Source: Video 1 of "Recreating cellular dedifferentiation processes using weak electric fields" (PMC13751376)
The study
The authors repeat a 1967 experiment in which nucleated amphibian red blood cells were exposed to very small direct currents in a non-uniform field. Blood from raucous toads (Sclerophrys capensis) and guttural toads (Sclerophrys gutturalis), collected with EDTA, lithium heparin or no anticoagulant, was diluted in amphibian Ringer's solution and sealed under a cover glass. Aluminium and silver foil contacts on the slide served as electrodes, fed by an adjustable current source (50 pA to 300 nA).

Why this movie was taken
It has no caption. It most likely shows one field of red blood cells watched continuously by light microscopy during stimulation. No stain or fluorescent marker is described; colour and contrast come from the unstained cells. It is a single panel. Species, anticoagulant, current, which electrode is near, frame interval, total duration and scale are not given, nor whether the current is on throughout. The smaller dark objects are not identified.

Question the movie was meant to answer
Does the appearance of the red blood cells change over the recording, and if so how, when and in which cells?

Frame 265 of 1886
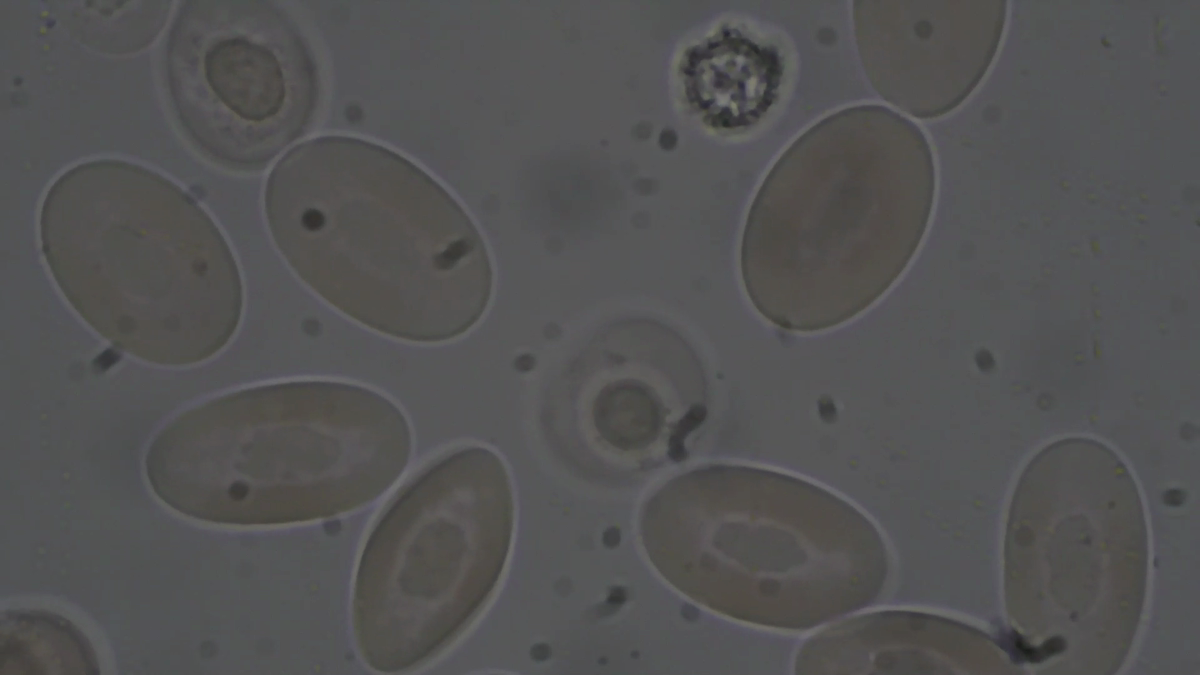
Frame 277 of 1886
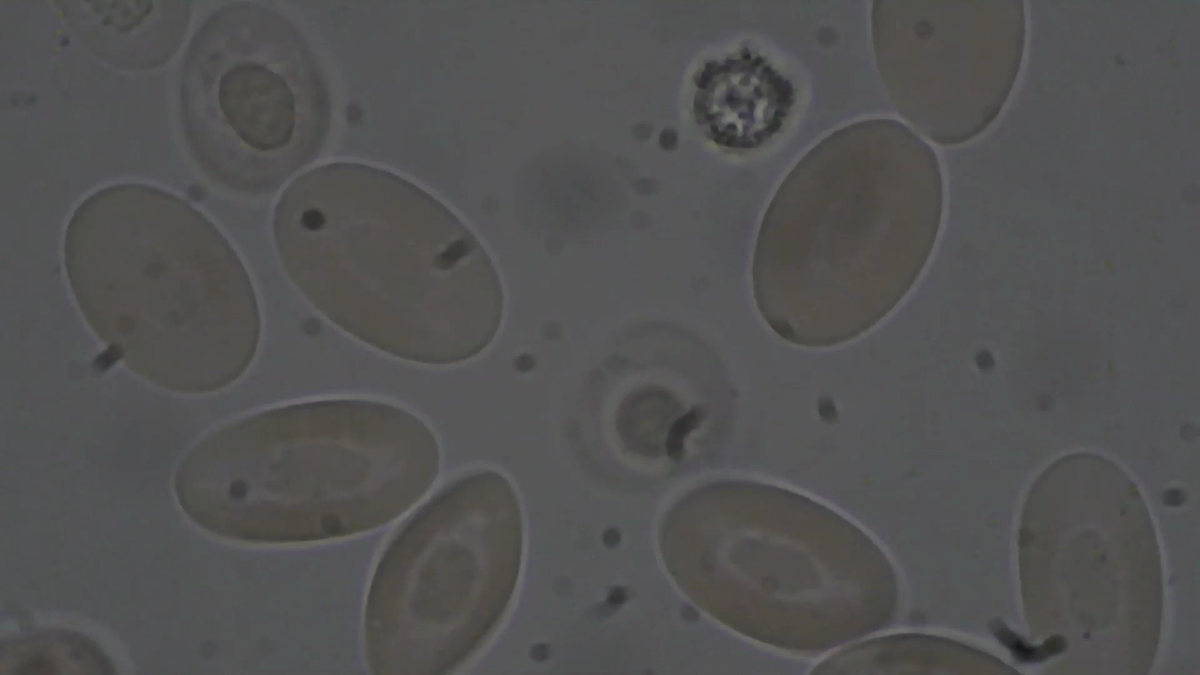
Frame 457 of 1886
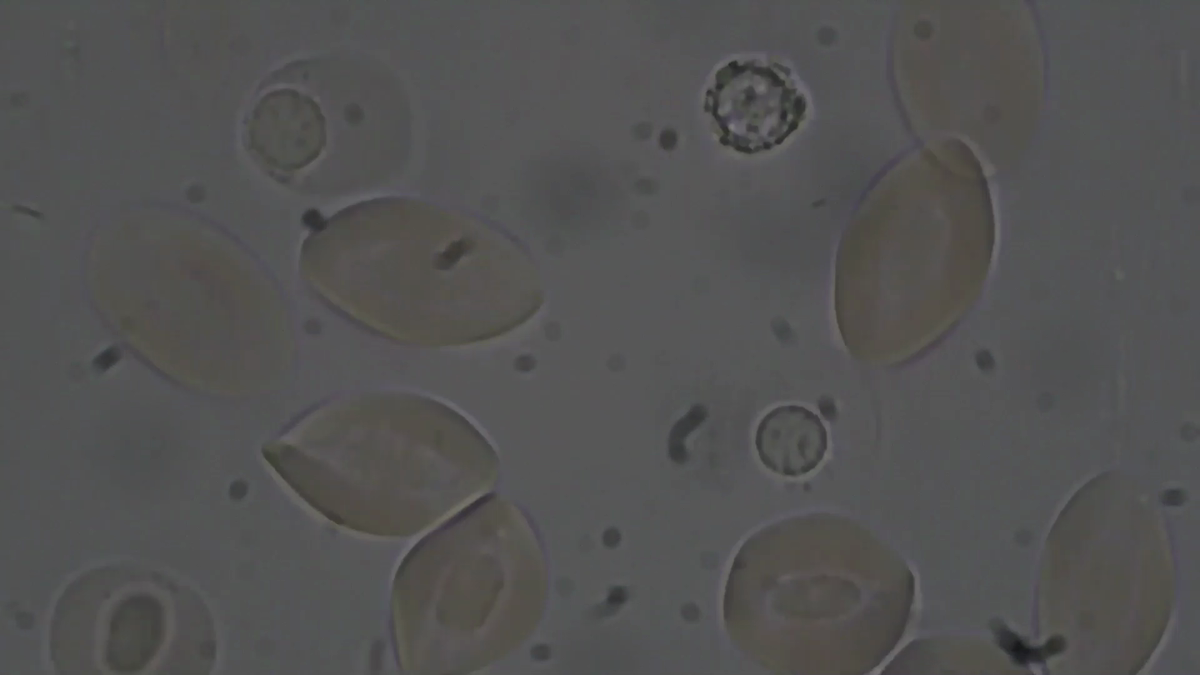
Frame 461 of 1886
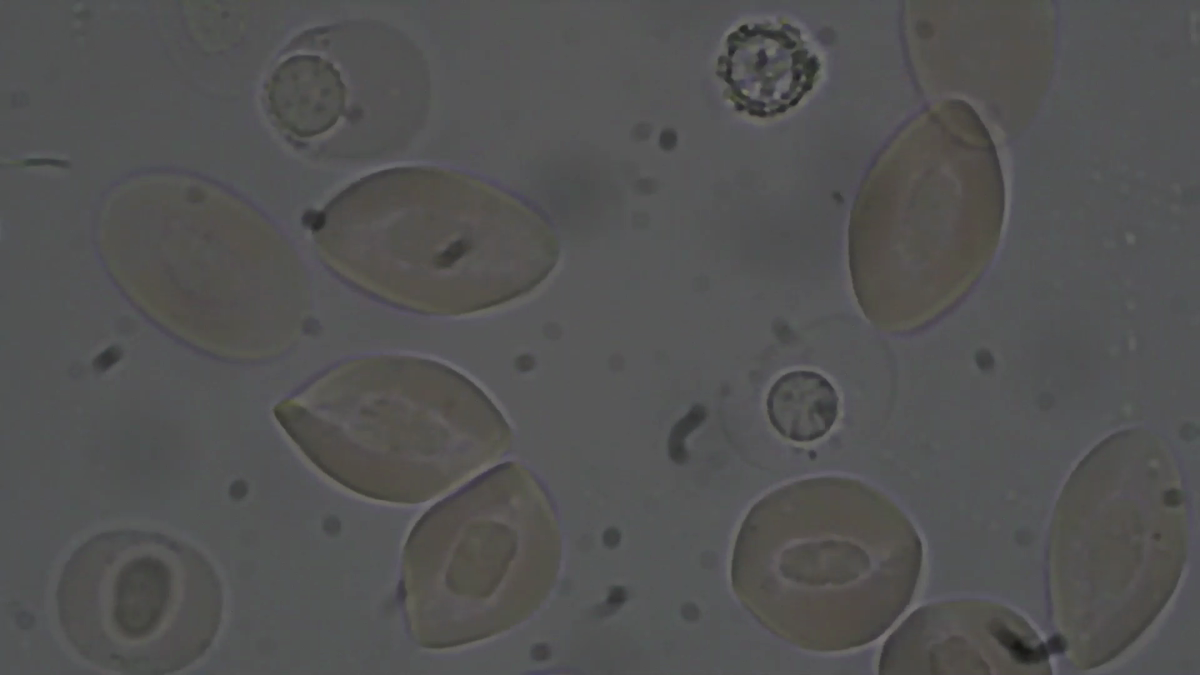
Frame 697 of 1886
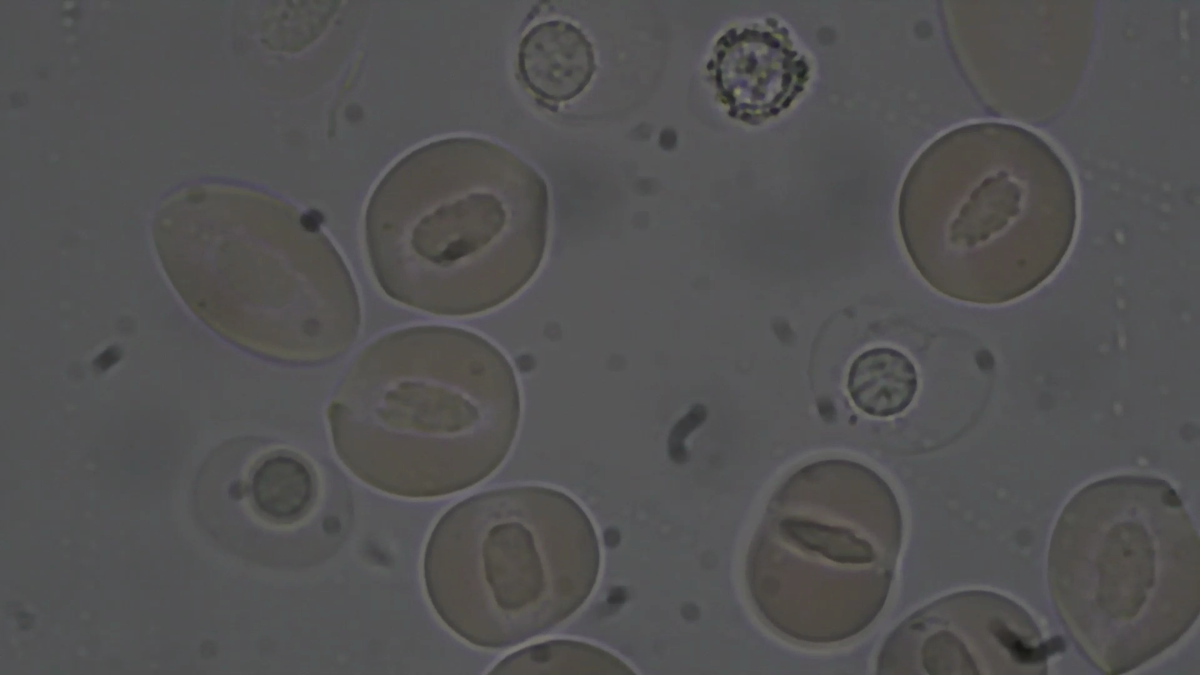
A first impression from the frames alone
A spindle-shaped pale zone joins the nucleus to the cell poles before the cell becomes pointed. Seen: in still-tinted ovals the pale zone is not an even halo. It is eye-shaped and drawn out along the long axis toward the poles (lower oval, about 216-323). Points and creases later appear on the same axis (323-485), and pale streaks persist at the nuclear tips after rounding (697-961). Established: nucleated red cells, toads included, have intermediate filaments linking nucleus and membrane. Inference: an axial nucleus-to-pole scaffold excludes haemoglobin and becomes visible as the cell is stressed; it may set where the point forms. The notes treat exposed nucleus, point and streaks as separate stages rather than one structure. Focus can exaggerate halos, but would not by itself predict alignment with later points.

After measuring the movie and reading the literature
Pale spindle precedes points in toad blood cells
In three toad red blood cells that could be timed cleanly, a pale, eye-shaped strip ran from the nucleus toward the two ends of the oval before those ends became pointed, but the movie cannot show that the strip is an internal scaffold or that it decides where the points form.

What cannot be tested comes first. The movie has no stain, focus stack or unstimulated control, so it cannot show what the pale zone is made of or why it appears. The two indirect tests of a guiding role that could be run did not support one.

When these toad red cells begin to change, the nucleus is not inside an even ring. A pale, eye-shaped zone stretches from it toward both ends of the oval. It lacks the yellow tint of haemoglobin. In the lower-left cell the tint deficit toward the poles reaches 0.65 while oblique sectors stay near 0.1, and a refocus between frames 260 and 300 hardly changes it. Defocus can make oval halos but does not explain this. All six outlined cells show some axial deficit; upper-right is weak. Close to the pole it is strong in three of six.

The zone comes before the points in three of six cells. Measured well beyond the nucleus, the deficit passes 0.35 by frame 165 in the lower-left cell, 237 in upper-centre and 165 in upper-left, against points at 329, 449 and 677. The lead holds at three curvature thresholds. In the other three cells, contact, overlap or the frame edge spoil the curvature, and the numbers there do not show a lead.

Does the zone decide where the point forms? The evidence is against it. In the lower-left cell the points lie 2-3 degrees from the cell's own axis but 9-12 degrees from the pale arms; in upper-centre the arms do no better. The more depleted pole became the sharper one in two of four cells. Part of the contrast is the flanks becoming denser.

One result favours a real structure. After rounding, the pale zone stays with the nucleus in three of five cells, lying 71-86 degrees from the cell's long axis in lower-right; it failed to show in upper-centre and lower-centre. Side-on cells show the nucleus in a pale slit, later in a clear cap beside a coloured globule.

The simplest account is a haemoglobin-poor region attached to the nucleus that stands out as the flanks thicken, followed by folding at the ends of the long axis. A filament link is possible but unseen.

The source text reports rounding, nuclear prominence and colour loss, not this zone. Its Figures 2 and 3 could not be opened; the one available image is the circuit. Nothing in the opened papers describes it, but older literature was mostly out of reach. The claim covers six cells in one movie, and the current cannot be credited.

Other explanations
1. Nucleus-to-pole filament scaffold, about 20%. For: the zone turns with the nucleus after rounding, up to 71-86 deg from the cell axis, so it is attached to the nucleus rather than to the cell outline; thin lines reach tips. Against: no filament imaged; strong signal near the pole in only 3 of 6 cells, and it fades there in lower-left as tips sharpen (0.43 to 0.10); direction and pole-order tests failed; upper-left holds a strong spindle over 500 frames without points.
2. Purely geometric ridge or fold (thin axis, buckling rim), about 15%. For: creases at the tips, flank tint up. Against: does not explain the zone turning with the nucleus after rounding.
3. Focus or display artefact, under 5%. Defocus makes halos (frame 53), but the axial signal survives a refocus and appears cell by cell.
Remainder: something not considered.

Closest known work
Nearest opened: PMC13751376 (source, full text): same cells and sequence; what is left as new is the axial shape of the pale zone, its lead over the points in 3 of 6 cells, and its staying with the nucleus after rounding in 3 of 5. PMC13762588 (review of nucleated erythrocytes, passages opened): elliptical cell, marginal band, load reaching the nucleus through cytoplasm; no axial pale zone in the passages. PMC9687212 (newt erythrocytes, passages opened): equatorial marginal band; no axial link. PMC5945717 (newt erythrocyte clumps, passages opened): vimentin label described in monocytes. PMC4569276 (iguana erythrocytes, not opened, abstract): mitochondria confined around the nucleus. From memory only, untested: Becker and Murray 1967; work on filaments joining nucleus and membrane in nucleated red cells; Bruecke's account of coloured matter withdrawing around the nucleus in treated newt cells.

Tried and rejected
Claim that the halo leads in 5 of 6 cells: narrowed to 3 of 6, because lower-centre, lower-right and upper-right do not show it in the numbers. Claim that the zone joins both poles in all cells: narrowed, 3 of 6 strong near the pole. Claim that it sets the point: direction and pole tests failed. Outlines: tint-threshold watershed and two radial settings failed; a check was used after overlay checks. Outlines at 53 and some at 33-77 are poor; the early upper-centre dip is unexplained. Polar measure with the cell axis is invalid after rounding, so the inner-zone axis was used; it failed in upper-centre and lower-centre. Upper-left at 770-850 has poor outlines (solidity 0.95). A check gave no output and was rerun as 29; a check was refused for lack of searches.

